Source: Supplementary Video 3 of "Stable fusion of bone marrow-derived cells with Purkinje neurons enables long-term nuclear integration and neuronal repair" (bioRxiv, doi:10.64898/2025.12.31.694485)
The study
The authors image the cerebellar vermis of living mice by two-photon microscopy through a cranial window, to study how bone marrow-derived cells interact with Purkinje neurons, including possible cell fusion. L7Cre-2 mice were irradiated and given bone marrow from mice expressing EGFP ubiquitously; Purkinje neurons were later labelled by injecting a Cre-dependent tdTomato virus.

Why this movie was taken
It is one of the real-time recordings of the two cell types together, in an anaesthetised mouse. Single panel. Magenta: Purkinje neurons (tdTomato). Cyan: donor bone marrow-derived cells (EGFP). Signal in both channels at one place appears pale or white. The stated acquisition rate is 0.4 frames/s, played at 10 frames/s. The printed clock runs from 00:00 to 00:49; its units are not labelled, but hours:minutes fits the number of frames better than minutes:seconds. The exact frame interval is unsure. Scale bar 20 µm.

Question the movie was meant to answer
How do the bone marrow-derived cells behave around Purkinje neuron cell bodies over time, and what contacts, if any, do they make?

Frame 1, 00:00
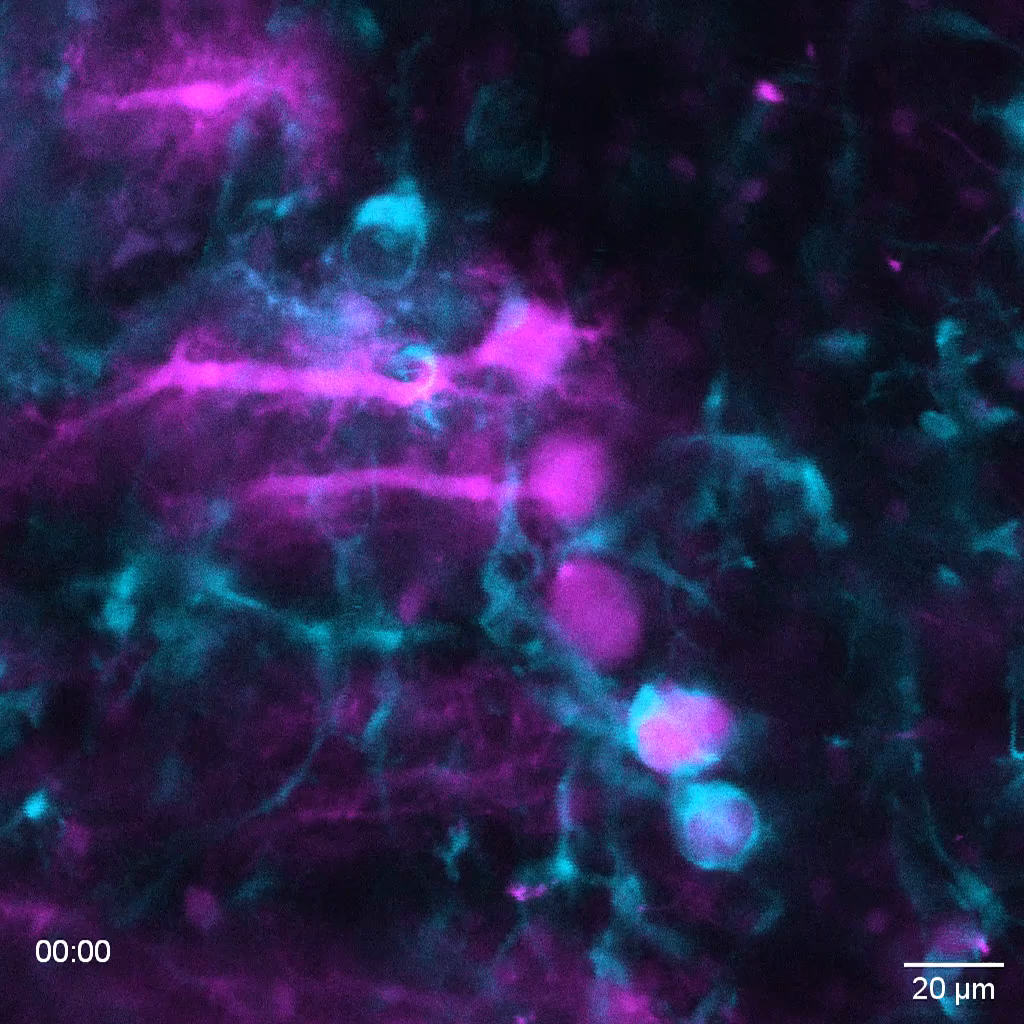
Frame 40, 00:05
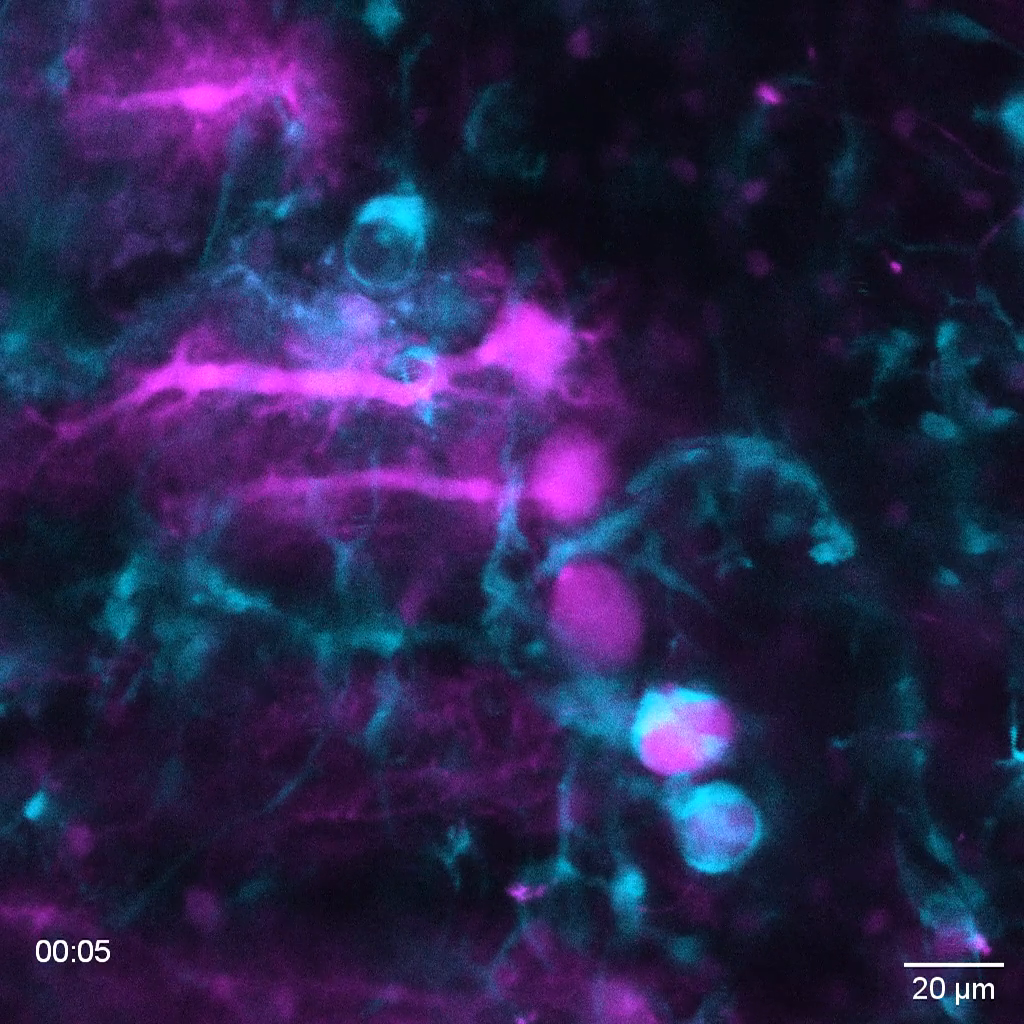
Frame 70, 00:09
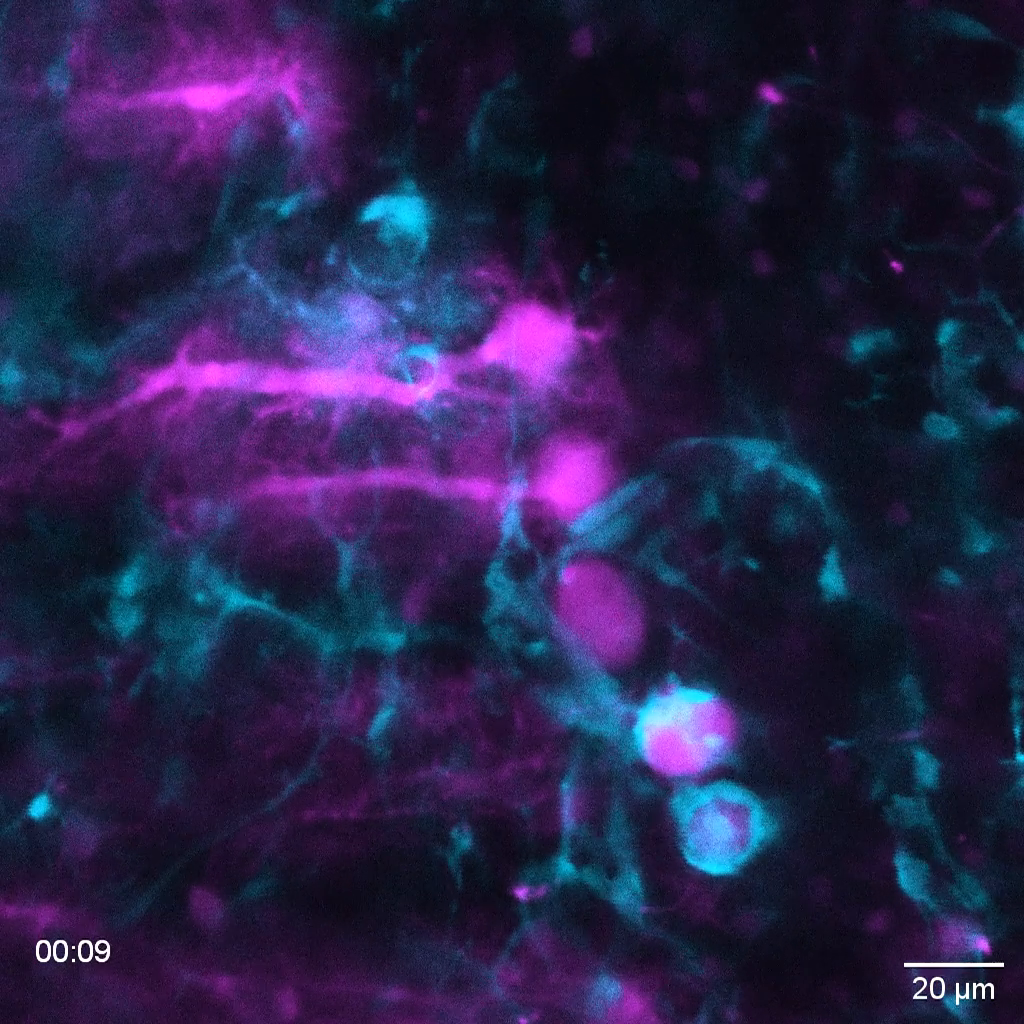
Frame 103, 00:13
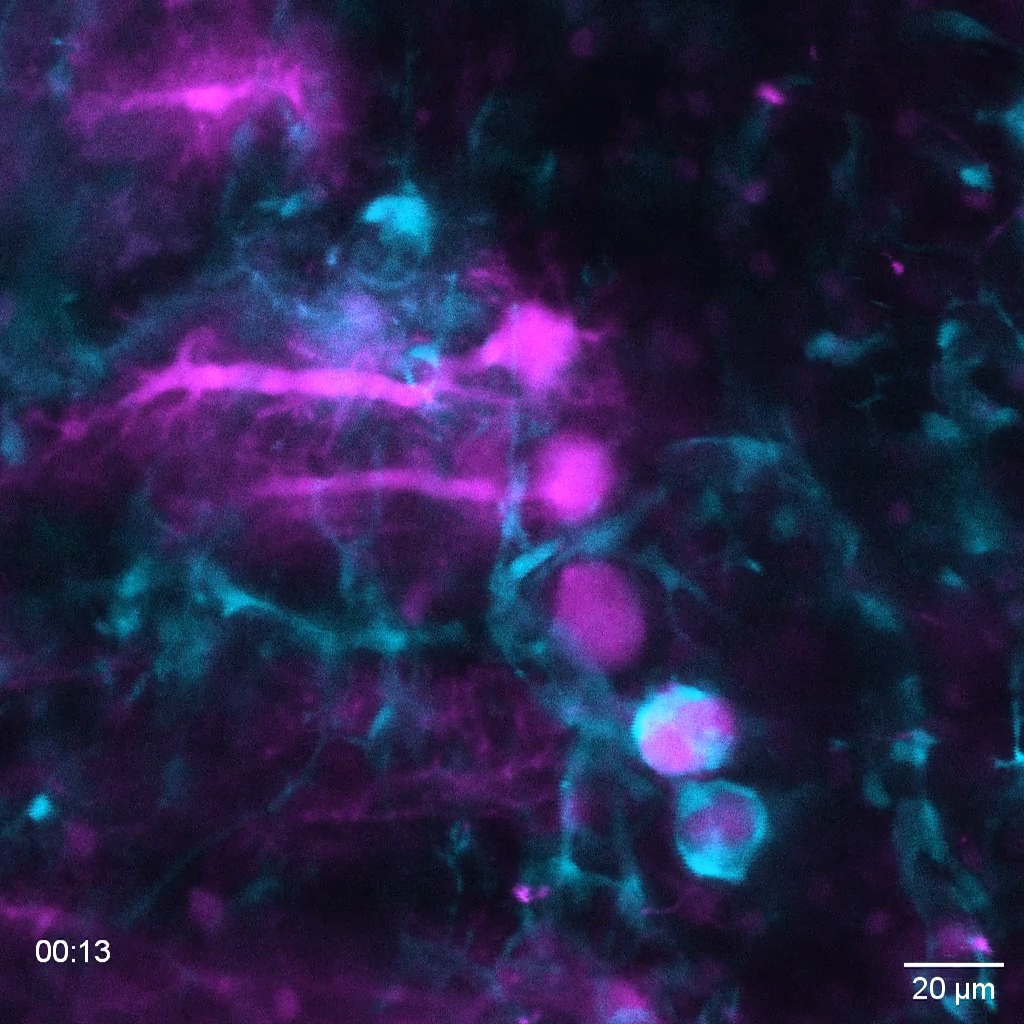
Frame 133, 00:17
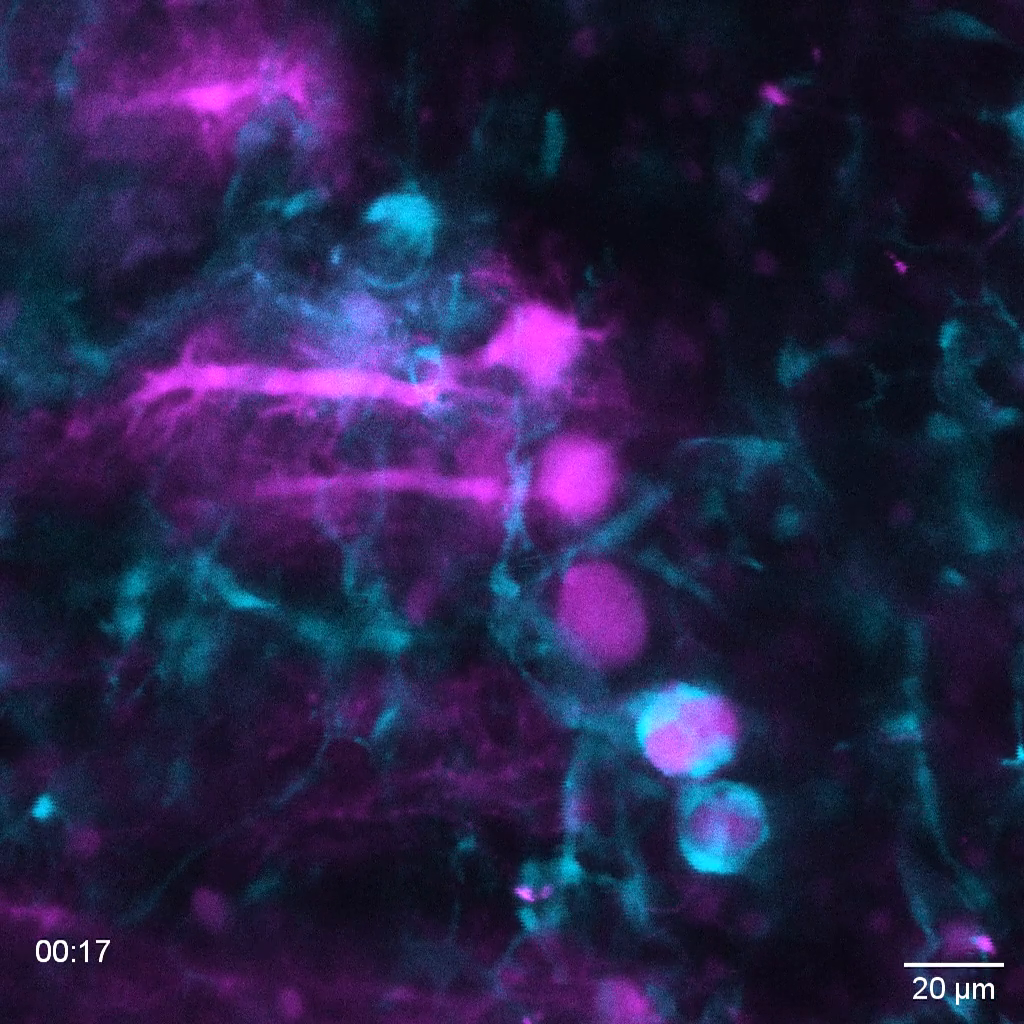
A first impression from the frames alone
A stationary process and a diffuse patch carry both markers throughout, possibly an already fused neuron out of plane. Seen: the process keeps its course while donor processes nearby change, carries both signals along tens of micrometres, and leads to a soft double-positive patch that neither moves nor resolves. The much brighter tdTomato dendrite beside it shows little EGFP along most of its length, so simple bleed-through from tdTomato is a poor explanation. Inference: it may be a dendrite of a neuron that contains both cytoplasmic markers, or donor and neuronal processes bundled together. It differs from the two enclosed bodies, where the signals stay patchy. If real, this field holds both a stable double-labelled neuron and active enclosure.

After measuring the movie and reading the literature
A probable double-labelled dendrite near enclosed Purkinje cells
A still, pale process near two neurons being wrapped by marrow-derived cells shows both colours along only about a third of its length, but another movie that matches the same field shows one dendrite-like process with both colours along its whole traced length, which the paper leaves unmarked.

The deciding test, following this process to a soma and counting nuclei, cannot be run: no stack of the field is supplied. A second test came out against the simple reading: the process does not have the same colour ratio in the two movies.

A Purkinje neuron that has acquired donor EGFP should show EGFP and tdTomato along one line; a donor cell resting on a dendrite should show two lines that part or move. In Video 3 the process is still: its course shifts by a few pixels and its EGFP pattern correlates at 0.93 from start to end. Three of four nearby donor areas correlate less, one equally (0.95), and all four vary more in brightness. tdTomato spill cannot explain it, since tdTomato-only structures have green-to-red ratios of 0.2-0.3.

Both colours are shown on only part of it. Between apex and patch red follows EGFP (red 10.3, EGFP 29.2), while two of two donor processes lack red. On the left limb, about two thirds of the length, red is 1.7 with an interval that includes zero; a red share as low as the right limb's could be missed, but the Video 2 share could not. The patch is not one fixed body: a red blob fades while EGFP rises.

Video 2 matches the field by five landmarks and by the soma column (0.79 against 0.63 mirrored). There, one violet dendrite-like process arches into a diffuse patch. Red and EGFP peak together for about 78 µm, on a path chosen from EGFP alone, with red above every displaced path; three of three donor processes lack this. The method finds two of two author-labelled fused dendrites in Video 4 and none of four processes in Video 1.

Yet the two processes do not overlay without a shift of about 6 µm, and red over EGFP is 2.13 in Video 2 but 0.35 and 0.12 in Video 3. So I hold the Video 2 process to be double-labelled at about 85%, the right limb or patch of Video 3 to be the same neuron at about 60%, and the whole Video 3 process at about 30%. Fusion itself is inferred; RNA transfer is not excluded.

Such neurons are the paper's main result and EGFP-filled dendrites were known from histology. What is left is one unmarked example, visible in Fig. 1C ix-xvi and cropped out of Fig. 2A, near two enclosed neurons.

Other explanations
1. Donor process lying on or bundled with tdTomato structures.
- For, in Video 3: left limb without measurable red, beaded look, separable red blob in the patch, R/G far from the Video 2 value.
- Against, in Video 2: coincident ridges for 78 µm with correlated intensity, steady through the movie.
- About 12% for the Video 2 process, about 60% for the left limb in Video 3, about 35% for the right limb.

2. tdTomato bleed-through or display colour.
- Against: G/R 0.72 against 0.18-0.20 in adjacent tdTomato dendrites; in Video 3 EGFP exceeds red.
- Under 3%.

3. EGFP leaking into red.
- Against: R/G of about 0 in donor processes (3 of 3 in Video 2, 2 of 2 in Video 3, 3 of 3 in Video 1).
- Under 3%.

4. Both markers in the neuron without whole-cell fusion.
- Vesicle-borne Cre mRNA reaching mononucleate Purkinje neurons is published (PMC4043485). The source argues against this for EGFP.
- Not distinguishable here; perhaps 10-15% of the double-positive case.

5. Videos 2 and 3 show different fields: about 5%.

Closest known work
Nearest: source preprint 10.64898/2025.12.31.694485 (opened). Same: double-positive Purkinje neurons with EGFP dendrites in vivo, stable for weeks. Left as new: only this unmarked process and its position near two enclosed neurons.
- PMC5954067 (opened, passages): same group; EGFP in soma, dendrites and axon of binucleate Purkinje cells, with sex-chromosome proof. Differs: fixed tissue and slices, EAE.
- PMC4201757 (opened, passages): review; GFP through perikaryon, axon and dendrites, and the stability debate.
- PMC4043485 (opened, passages): marker expression in mononucleate Purkinje neurons through vesicle-borne Cre mRNA; the rival route.
- PMC4514791 (abstract opening only): fusion in EAE, histology.

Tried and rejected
- Whole Video 3 process as double-positive: rejected; left-limb red 1.7, interval includes zero. The test would miss a red share as low as the right limb's.
- Patch as one stable double-positive body: rejected; red and EGFP drift in opposite directions.
- Direct overlay of the Video 2 course on Video 3: no ridge without a shift of about 28 px. So identity of the two processes rests on field, general shape and the patch.
- Equal colour ratio in both movies: came out against (2.13 against 0.35 and 0.12). One shared soma has similar display red in both (153 and 165), so red scaling alone does not readily explain it.
- Whole-frame EGFP template matching as proof of one field: weak (0.337 against 0.323 rotated).
- Soma at about (780,440) in Video 2 as parent: extra EGFP at its top (G/R 0.40 against 0.29), but a donor process sits there and it has its own tdTomato dendrite.
- Clock units, and the order of Videos 2 and 3, could not be settled.

